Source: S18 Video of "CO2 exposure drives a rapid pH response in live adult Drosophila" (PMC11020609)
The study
The authors image a pH sensor through the ventral abdominal cuticle of living, intact adult female Drosophila, glued down and slightly flattened in a gas chamber, and test how a pulse of CO2 affects intracellular pH in ovarian follicle cells. They compare control flies with flies lacking all six Imaginal disc growth factors (Idgf-null).

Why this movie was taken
It is one of 11 Idgf-null recordings. The fly expresses tpHusion everywhere, tethered to the cell membrane: SEpHluorin (green) is brighter at higher pH; FusionRed (magenta) is relatively insensitive to pH. One merged confocal panel shows an egg chamber; the yellow outline marks the main-body follicle cells where each channel was measured. 100% CO2 is on from 1 to 2 min. Frames are 15 s apart, clock 00:00 to 10:00 min:sec. Scale bar 50 µm. Muscle peristalsis can move egg chambers, and some samples could photobleach after 8–10 min.

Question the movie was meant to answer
Does the green signal relative to magenta in the follicle cells change during the recording, and if so when, how much and for how long?

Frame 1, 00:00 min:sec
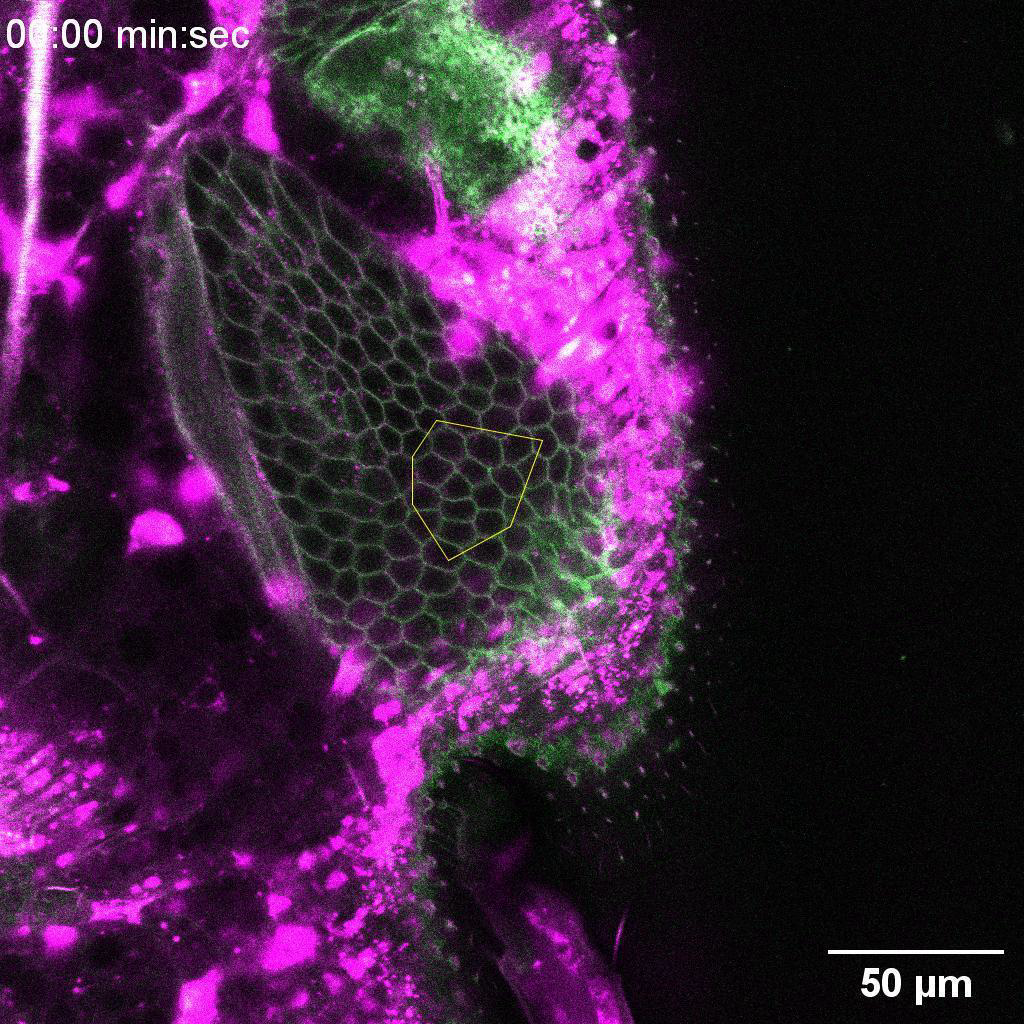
The follicle cells form a one-cell-thick epithelium around the egg chamber's germline, which they nourish, pattern and eventually enclose in eggshell. Here we look onto that sheet through the cuticle of an intact female. tpHusion sits in the cell membranes, so it outlines closely packed polygons with dark interiors. SEpHluorin dims as the nearby cytosol acidifies, while FusionRed serves as the reference, so their ratio reports pH.

Follicle cells normally hold their pH steady with membrane acid-base transporters and cytosolic buffers. CO2, which flies take in through their tracheae, crosses membranes readily. Inside cells it hydrates, with help from carbonic anhydrase, to bicarbonate and protons. A one-minute pulse is thus an acid load, testing how far pH falls and how fast it recovers without the six Idgfs, secreted chitinase-like proteins.

At 00:00 the cells are at their pre-CO2 baseline. SEpHluorin is clear along the borders with FusionRed, including in the outlined main-body cells, so the sensor is not strongly quenched, though one merged frame gives no absolute pH. The sheet looks continuous, with no obvious gaps. The intense FusionRed-channel signal around it probably comes from fat body and other tissue, perhaps with some autofluorescence, and should not be read as follicle-cell pH.

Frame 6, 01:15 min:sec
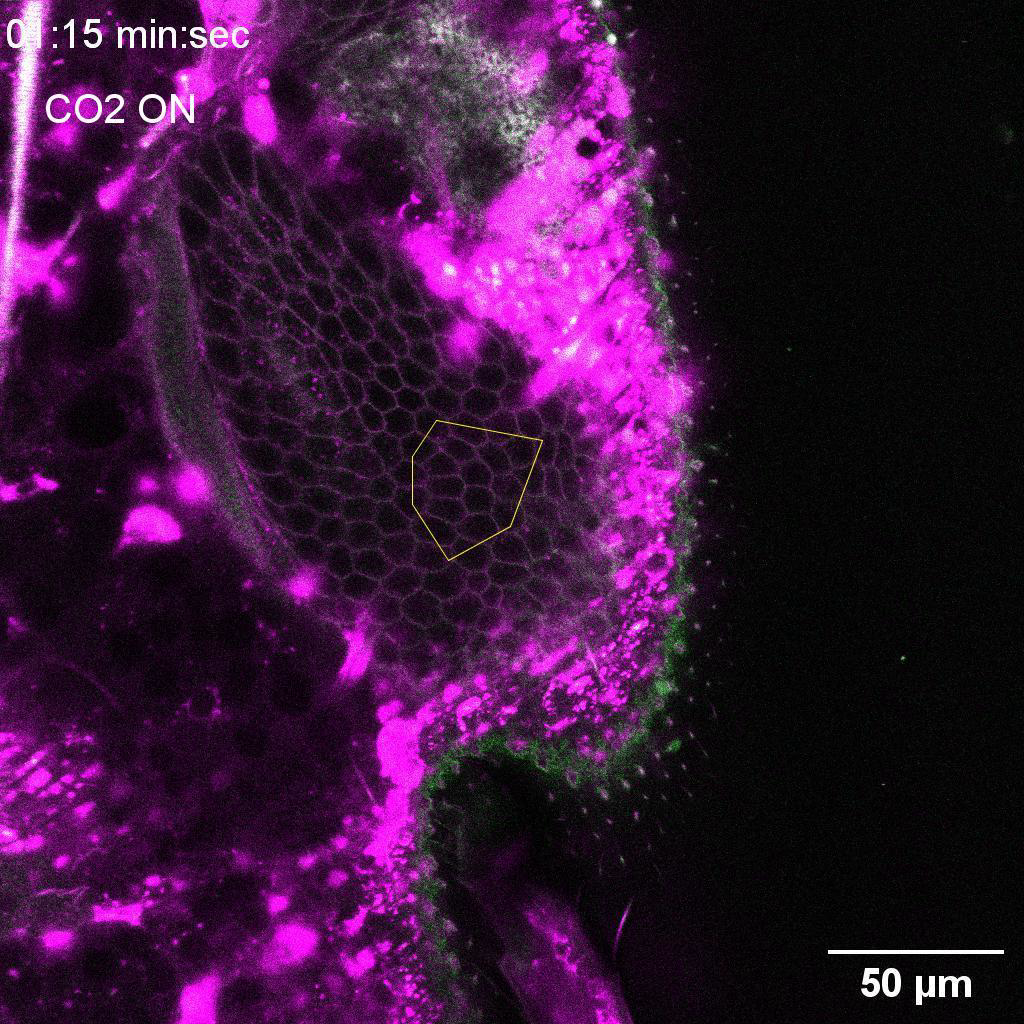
The follicle cells are acidifying abruptly as CO2 enters them faster than their buffers and acid-base transporters can compensate. Through 00:45 the epithelium holds a steady baseline. At 01:00, as the gas comes on, SEpHluorin in the outlined main-body cells has already dropped by about a fifth while FusionRed is unchanged. By 01:15 the ratio is less than half its baseline: a weak SEpHluorin signal remains on the borders, and FusionRed still traces them. Most of the fall thus takes about 30 s.

Because the borders stay sharp and SEpHluorin-channel signal persists at the body surface, focus loss, bleaching or peristalsis cannot easily explain the drop. By 01:15 every part of the sheet has lost a similar share, and the bright tissue beside the egg chamber has lost SEpHluorin too, which fits a gas spreading through tracheae and hemolymph rather than a signal passed from cell to cell. Carbonic anhydrase probably helps hydrate CO2 this quickly. The cell mosaic stays intact. Whether losing the Idgfs alters this fall requires comparison with controls.

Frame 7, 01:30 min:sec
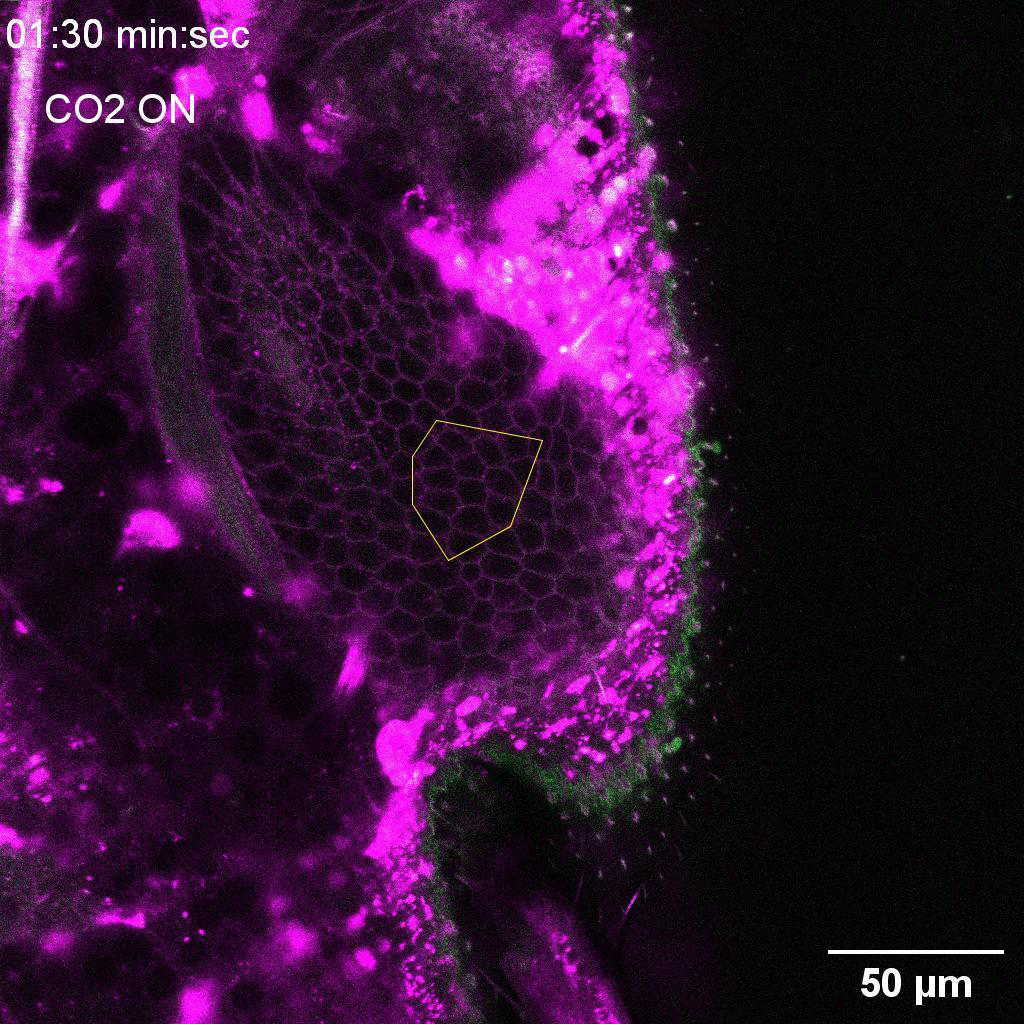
The follicle cells acidify further while CO2 stays on, with no sign yet that they are exporting acid faster than the gas supplies it. The borders that still carried some SEpHluorin at 01:15 lose about another third of it by 01:30 and now show mainly FusionRed, inside the outlined main-body group and across the sheet. The ratio falls from a little under half to just over a third of baseline, the slower tail of the drop.

The slowing probably means dissolved CO2, bicarbonate and protons are approaching a new equilibrium, although SEpHluorin is now so dim that it may barely report any further drop. Na+/H+ exchange or bicarbonate uptake may already be working, but continuing CO2 entry would mask it.

The body wall begins to move outward and the tissue next to the chamber slides by roughly 10 µm, so the abdomen is changing shape and some dimming could reflect depth; FusionRed also weakens by about a tenth. Yet FusionRed still traces intact polygons, and the cuticle rim keeps its SEpHluorin-channel signal, probably autofluorescence, so selective loss at follicle-cell membranes best fits lower pH.

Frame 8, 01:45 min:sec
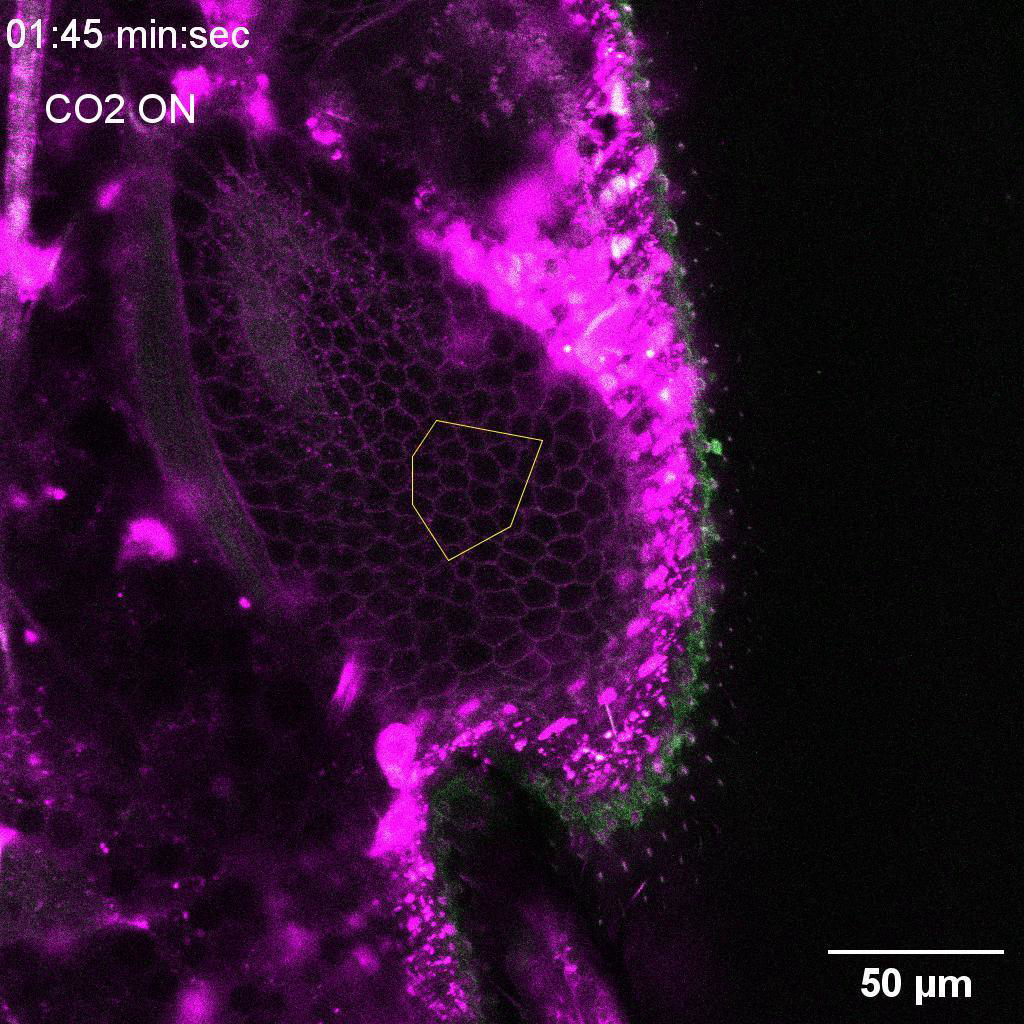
The follicle cells stay acid-loaded with CO2 still on, and they show no visible recovery 45 s into the pulse. Their borders remain mainly FusionRed, both in the outlined main-body cells and across the sheet, with the ratio barely lower than at 01:30, at about a third of baseline. This fits a plateau in which CO2 hydration and buffering are near equilibrium and any acid export is too small to show. A further fall could still be hidden, because so little SEpHluorin signal is left.

The larger change is mechanical. The abdominal wall is now displaced outward, by about 2 µm in some places and 10 µm in others, while the chamber's opposite side moves away from it, so more follicle cells come into view. CO2 may be relaxing the body-wall muscles and letting the abdomen swell or sag; nothing here reports muscle activity directly. The optical plane probably now cuts deeper through the domed epithelium, so that the hazy patch amid small cell profiles may be the cells' inner ends or the oocyte surface. The outline therefore covers a somewhat different set of cells, but neighbours are equally dim. The polygons remain continuous.

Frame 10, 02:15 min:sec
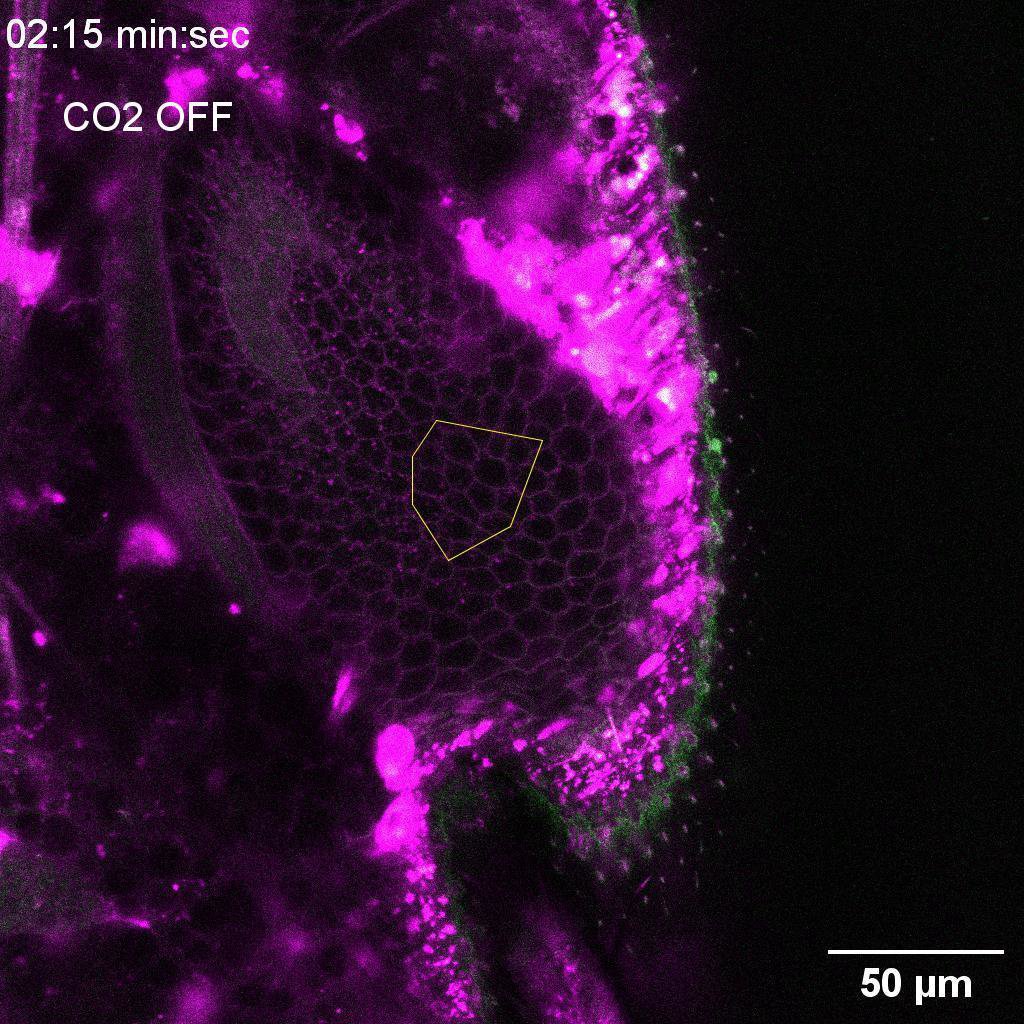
The follicle cells remain acid-loaded for at least 15 s after the gas is switched off. At 02:00 and 02:15 FusionRed still dominates the borders of the outlined main-body cells and their neighbours. Any SEpHluorin return by 02:15 is a few percent of baseline, too small to trust, so the deepest acidification lasts at least to the end of the pulse.

Recovery needs CO2 to leave first. The chamber, tracheae and hemolymph probably still hold enough to keep the gradient out of the cells shallow. Once it falls, hydration should run backward, consuming protons and bicarbonate as CO2 diffuses away; acid export would add to this. The lag therefore says little about the transporters, or about loss of the Idgfs.

The organs are quietening: between 02:00 and 02:15 the chamber shifts by only 2–3 µm, nearly as one piece, and the body wall stands at its outermost position, about 3–14 µm out. This fits muscles stilled by CO2, known to immobilise flies. FusionRed puncta are more evident among the follicle cells. These may be endosomes or lysosomes, where FusionRed would outlast SEpHluorin, but the changed depth could equally expose them. The polygons stay continuous.

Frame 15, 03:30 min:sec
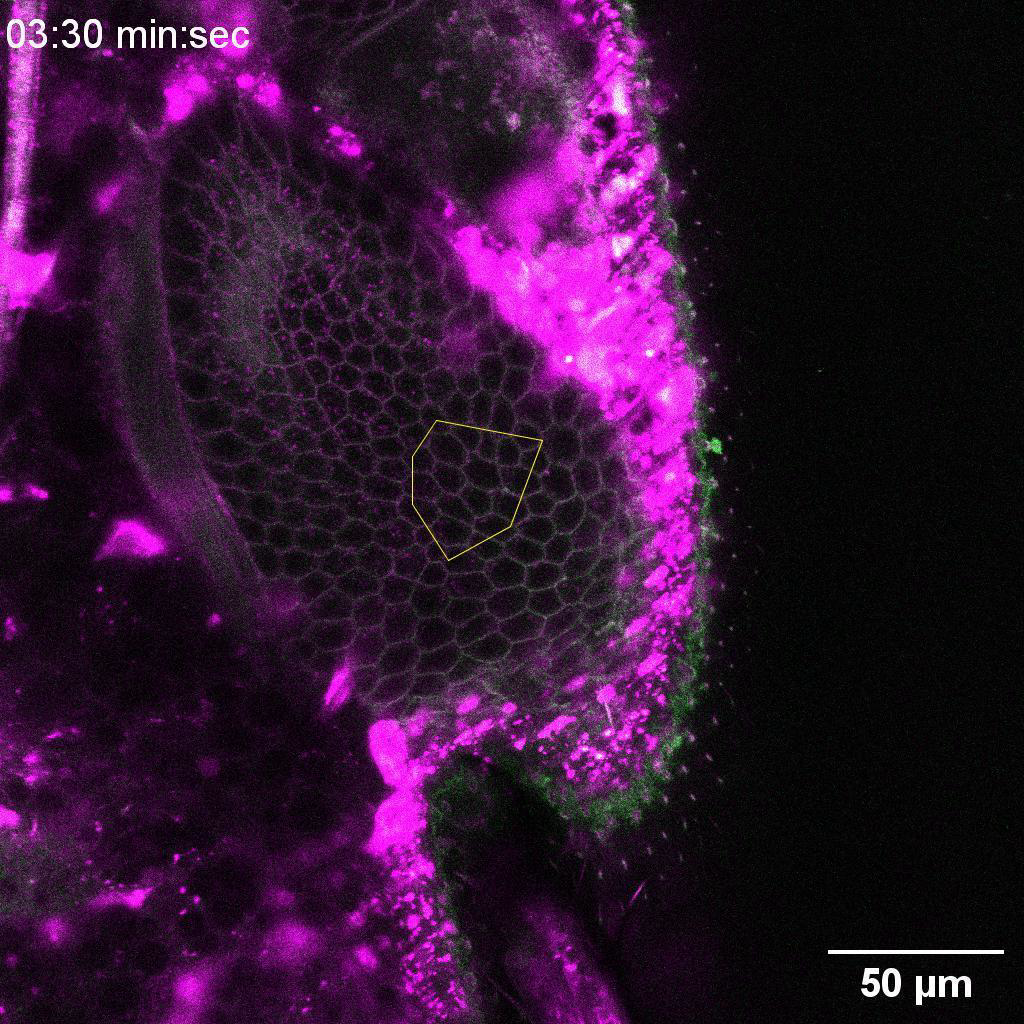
The follicle cells are now shedding their acid load, and their pH is climbing back. SEpHluorin in the outlined main-body cells starts to rise by about 02:30, is clearly up at 02:45 and strengthens in every frame after, so the trough outlasts the gas by only about 15–30 s. By 03:30 the ratio is roughly halfway back to baseline and the borders carry both signals. Recovery is still much slower than the roughly 30 s collapse.

The return runs through the whole sheet, which fits CO2 washing out through hemolymph and tracheae, so that bicarbonate and protons recombine and leave as CO2. Acid export may contribute, but this movie cannot separate the two. The organs lie almost still from 02:30 to 03:30 and FusionRed rises only slightly, so neither movement nor sharper focus produces the changed ratio. The stillness is probably CO2 anaesthesia outlasting the gas.

Reversibility argues against bleaching or lasting sensor damage. Some puncta remain FusionRed-only while the borders recover, as acidic endosomes or lysosomes would, though their visibility also depends on depth. The epithelium remains continuous without the Idgfs.

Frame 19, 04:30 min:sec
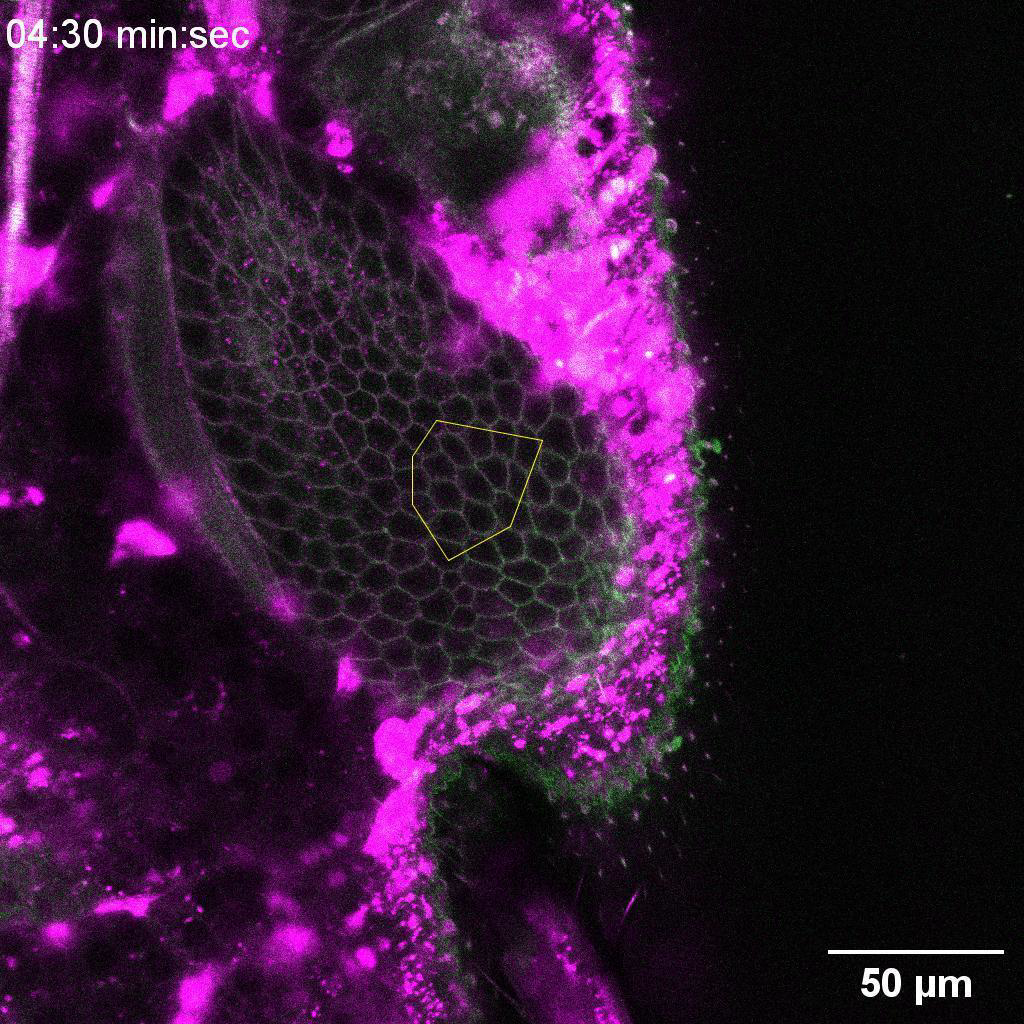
The follicle cells keep recovering toward their resting pH, and the climb is already slowing. The ratio in the outlined main-body cells rises through 03:45 and 04:00, then changes little from 04:15 to 04:30, when it stands at about four-fifths of its starting value, two and a half minutes after the gas went off. This fits residual CO2 washing out of hemolymph and tissue, probably with some acid export, and it shows that Idgf-null cells can reverse most of the load.

SEpHluorin is stronger in cells toward the nearby body wall than at the opposite end of the chamber, but the same gradient was there at 00:00. Measured against their own baselines, the regions have recovered to a broadly similar degree, so the gradient is not uneven recovery. It may reflect depth, or a standing pH difference: follicle cells at the posterior are more alkaline than those farther forward from stage 9 on [PMC6588877], though this chamber's axis is not established here.

FusionRed-only puncta persist. After nearly two quiet minutes the organs begin moving again at 04:30, probably as muscle contraction returns, while the epithelium stays continuous.

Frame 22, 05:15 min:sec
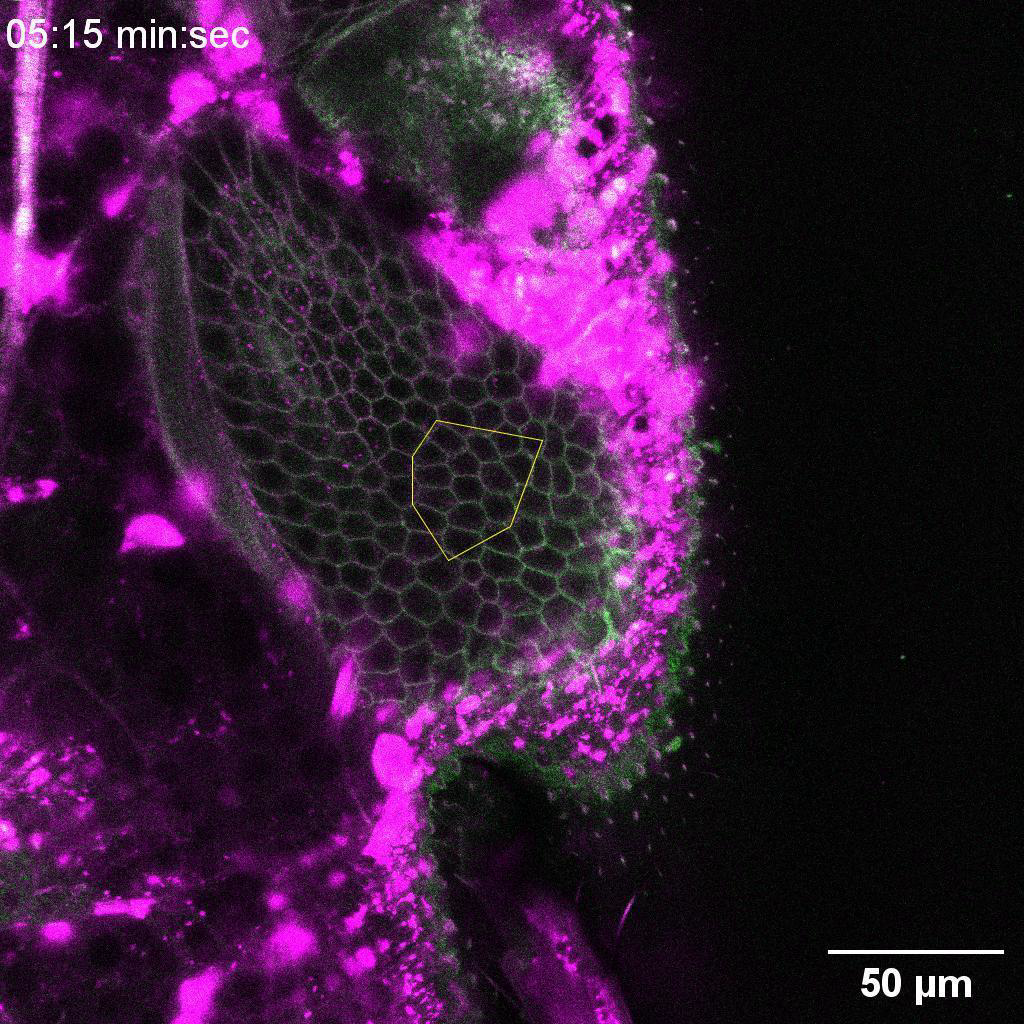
The follicle cells continue to recover from the acid load, but only modestly over these 45 s. SEpHluorin rises a little further relative to FusionRed, and the outlined main-body cells reach almost nine-tenths of their starting ratio. More than three minutes after the gas went off, pH is thus still creeping upward. This probably reflects the last excess CO2 leaving, with slow acid extrusion adding to it, though SEpHluorin brightness cannot separate the two.

The adjacent tissue beyond the chamber also gains SEpHluorin signal, consistent with body-wide clearance, although it moves as well and new focus could contribute. The far side of the egg chamber shifts about 6 µm toward the body wall, probably pushed by muscle contraction, which is again moving the organs. The body wall is settling inward but is still a few micrometres out where it bulged most. The hazy patch shrinks and sharper cells appear, as expected if the plane returns toward its earlier level in the epithelium. Cells near the wall remain richer in SEpHluorin, as they were before the pulse. FusionRed-only puncta persist.

